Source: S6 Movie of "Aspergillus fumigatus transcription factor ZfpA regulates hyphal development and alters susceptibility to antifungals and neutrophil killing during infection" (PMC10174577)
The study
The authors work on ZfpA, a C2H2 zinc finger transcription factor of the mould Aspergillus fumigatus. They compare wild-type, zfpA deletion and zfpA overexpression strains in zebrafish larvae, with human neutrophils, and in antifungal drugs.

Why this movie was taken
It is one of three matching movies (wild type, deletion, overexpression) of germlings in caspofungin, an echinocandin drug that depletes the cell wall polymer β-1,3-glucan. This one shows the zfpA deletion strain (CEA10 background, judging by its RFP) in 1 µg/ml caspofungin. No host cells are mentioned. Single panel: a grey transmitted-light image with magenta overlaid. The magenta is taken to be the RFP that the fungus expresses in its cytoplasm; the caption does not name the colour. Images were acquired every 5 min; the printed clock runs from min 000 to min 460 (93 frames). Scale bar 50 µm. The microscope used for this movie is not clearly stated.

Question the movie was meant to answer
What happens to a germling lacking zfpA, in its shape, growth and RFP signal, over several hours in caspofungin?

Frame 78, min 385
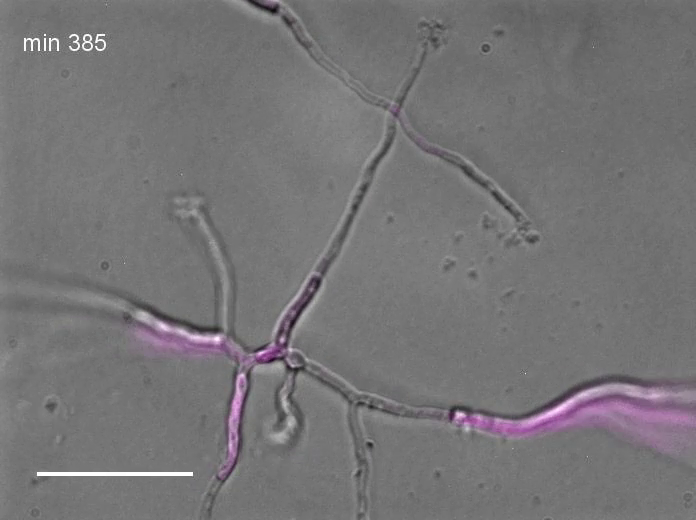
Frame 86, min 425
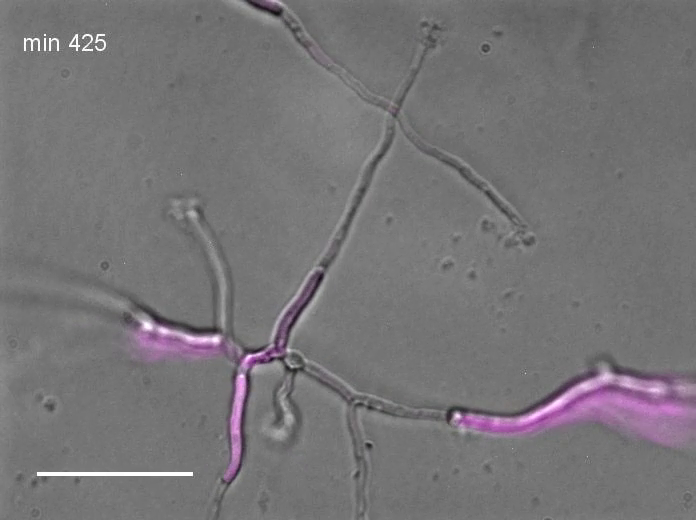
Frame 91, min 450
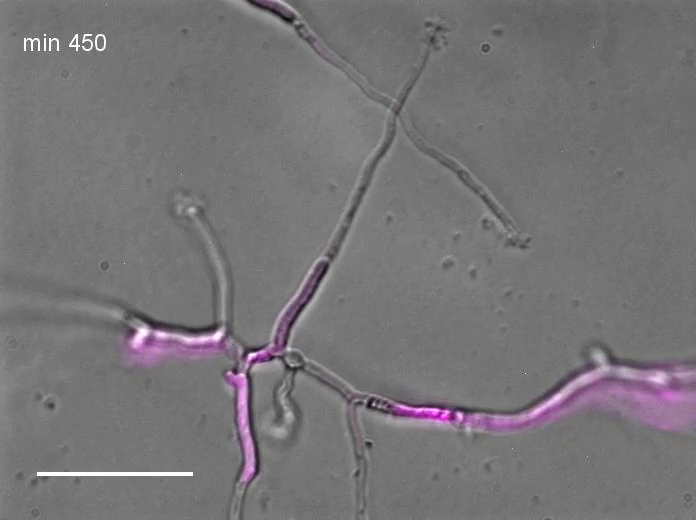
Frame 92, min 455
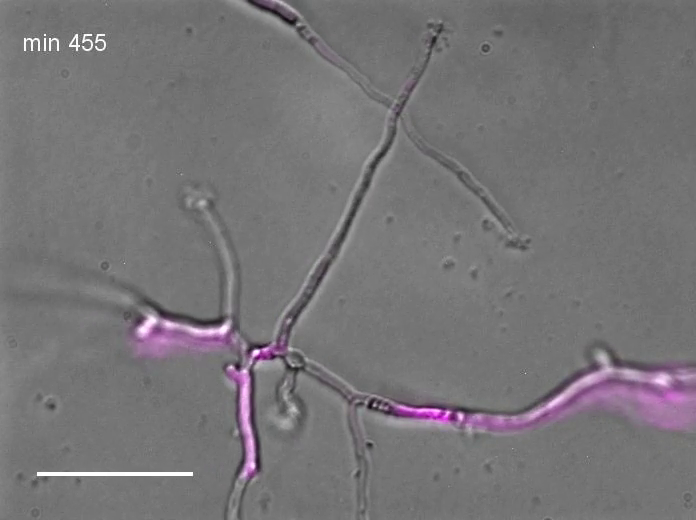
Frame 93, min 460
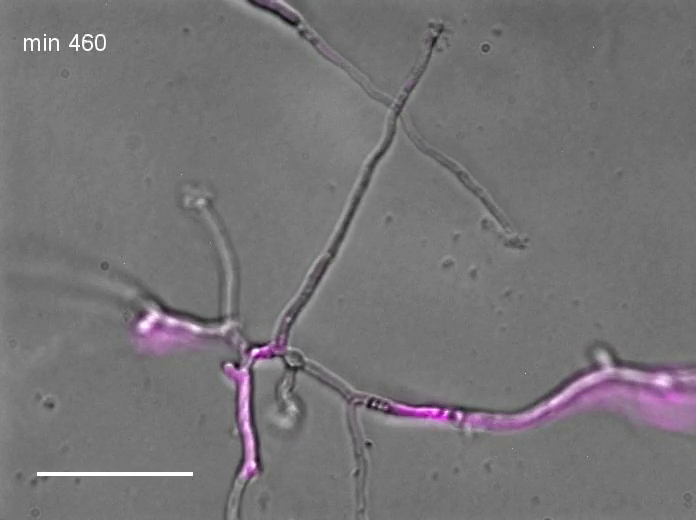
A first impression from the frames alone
Cytoplasm that invaded a dead hypha stays concentrated with a sharp front, as if enclosed again. Seen: between min 445 and 450 RFP fills about 20 µm of an emptied tube, led by dark granules, then stays bright with a front that does not advance through min 460. The stump's RFP was instead almost gone within 5 min of its own failure. Known: a free soluble fluorescent protein would spread over tens of micrometres well within 10 min in an open tube. Inference: the invading material is probably bounded by a resealed membrane, a gelled or packed granule plug, or another septum near the junction. That would make the event closer to protoplast herniation than to leakage, and possibly survivable. The adjoining tube's loss of about 40% of its RFP fits transfer.

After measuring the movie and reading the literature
Cell contents burst into a dead fungal segment
In one segment of a mould treated with an antifungal drug, the contents of the neighbouring segment burst into the emptied tube within five minutes and stayed there, dense and sharp-edged, for the last ten minutes filmed, with an existing cross-wall at the far end explaining much but not all of why they stopped.

What cannot be tested comes first: whether the invading material is bounded by membrane, gelled or merely plugged needs bleaching, a membrane label and a dead-cell dye. This is one event with three frames after it.

The event itself is real. A segment of the mutant's second tube emptied at min 380, when an outgrowth by its outer septum collapsed, and stayed empty for 65 min. Between min 445 and 450 it refilled from the outer tube: RFP rose from 1.9k to 90.7k and was still 87.8k at min 460. Other compartments, background and registration did not jump with it.

Why did it stay? The movie's earlier frames answer much of this. When the left neighbour lysed, this segment's living RFP ended abruptly at x~368 for 10-15 min, so a working septum or plug was there. The granules leading the invasion stop at the same place. The front met a closed end. That largely fulfils the first reader's own condition for refutation. The stump used as contrast drained towards a burst tip, so it is not a matched control.

Part of the puzzle survives. RFP ends about 8 µm short of that septum, and just inside the entrance it is about twice as dense as just outside for 10 min. I infer a gelled, compacted or re-plugged mass. Against this: the faint toe creeps 1.3 µm, faint RFP rises a little beyond the septum, and the gain is only half of what the source lost.

Other movies narrow the claim. In wild type, 2 dead segments were re-entered. In one, a sharp front advanced about 5 µm in 65 min. In the other, faint RFP returned by frame 58, then the tube filled over about an hour, and by the end it was swelling. Frame 58 follows an unmarked time gap in all three movies, so its speed is unknown. A sharp, retained front in a dead tube is therefore not special to the mutant; the fast, dense surge was seen in 1 of 3 re-entries. The overexpression movie could not test it.

The source paper mentions only RFP loss with lysis. Regrowth into lysed compartments, and recovery of fluorescence over 45 min or more, are published (PMC12884456). The rapid dense surge I did not find, though one key paper could not be opened.

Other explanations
1. Pre-existing septum alone holds soluble RFP. For: septum position equals granule end; the unretained case had an open tip. Against: RFP stops 8 µm short; persistent entrance step. About 25%.

2. Gelled or compacted cytoplasm with a packed granule plug. For: granular texture, static gradient, RFP denser than the adjoining source. Against: mobility unmeasured, 3 frames only, toe creeps 1.3 µm. About 40%.

3. Entrance re-plugged, contents bounded at both ends. For: bright body remains at the old septum; no back-flow (source 448-560 keeps falling, 111k to 94k). Against: RFP inside is graded 1.0k to 1.9k rather than uniform. About 20%; may combine with 2.

4. Membrane-bounded herniated protoplast. For: sharp front. Against: no membrane marker, no growth, septum explains the stop. About 12-15%.

5. Intrahyphal tip growth. Against: 20-27 µm in 5 min or less; the WT lower-right front moved about 5 µm in 65 min. Below 3%.

6. Imaging artefact or an unmarked pause. Against: controls at frame 91. A pause like the one at frame 58 would show as a growth jump in all living tips, which is not seen at 91. Below 3%.

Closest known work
NEAREST OPENED: PMC12884456 (read in passages), A. fumigatus in caspofungin, live. Same: lysed compartments regain cytosolic fluorescence; retrograde intrahyphal growth from a branch septum back into a lysed basal compartment; 'resuscitation' with replenished fluorescence and turgor taking 45 min to 9 h; unexplained post-lytic aggregates at tips. The WT left tube here resembles that. Left as new: a surge in 5 min or less into a dead subapical compartment that stays dense and confined, once.

PMC11069582 (passages): lysis contained by plugged septa; new tips grow into lysed compartments.
PMC6078979 (passages): Woronin bodies seal septa beside damaged compartments in azoles; no surge in the passages returned.
PMC13321839 (passages searched): ZfpA, chitin and tip lysis; only the reference list matched.
PMC5610538 (tried, not in the open collection): title reports tip lysis with regenerative intrahyphal growth; as it could not be read, it might already contain such an event.
PMC5656841, PMC5745230, PMC5345055, PMC8809332, PMC10023807 (search openings only): septal plugging; septa and wall stress.

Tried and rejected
Gain, focus or stage jump at frame 91: rejected. Automatic re-entry search: other hits in the main movie (58, 74, 86, 92) coincide with a time gap, drift or sideways movement of living tubes (frame 92); none is a refill. That search needed RFP above 20 and missed the dim WT left-tube refill, so its empty result in WT does not count; per-frame profiles replaced it. Unmarked acquisition gap between frames 57 and 58: RFP area jumps in all three movies at that frame (9-41%), so 'within 5 min' cannot be claimed for the WT refill. WT lower-right profile leaves the hypha after about frame 82 and was not used beyond that. Transfer balance failed: gain is about half the loss. Very faint RFP also rose left of the septum in the dead lateral branch (26 to 86 per px at its base, frames 88-93, against about 290 alive): slight, partly before frame 91, so a small leak past the septum is not excluded.

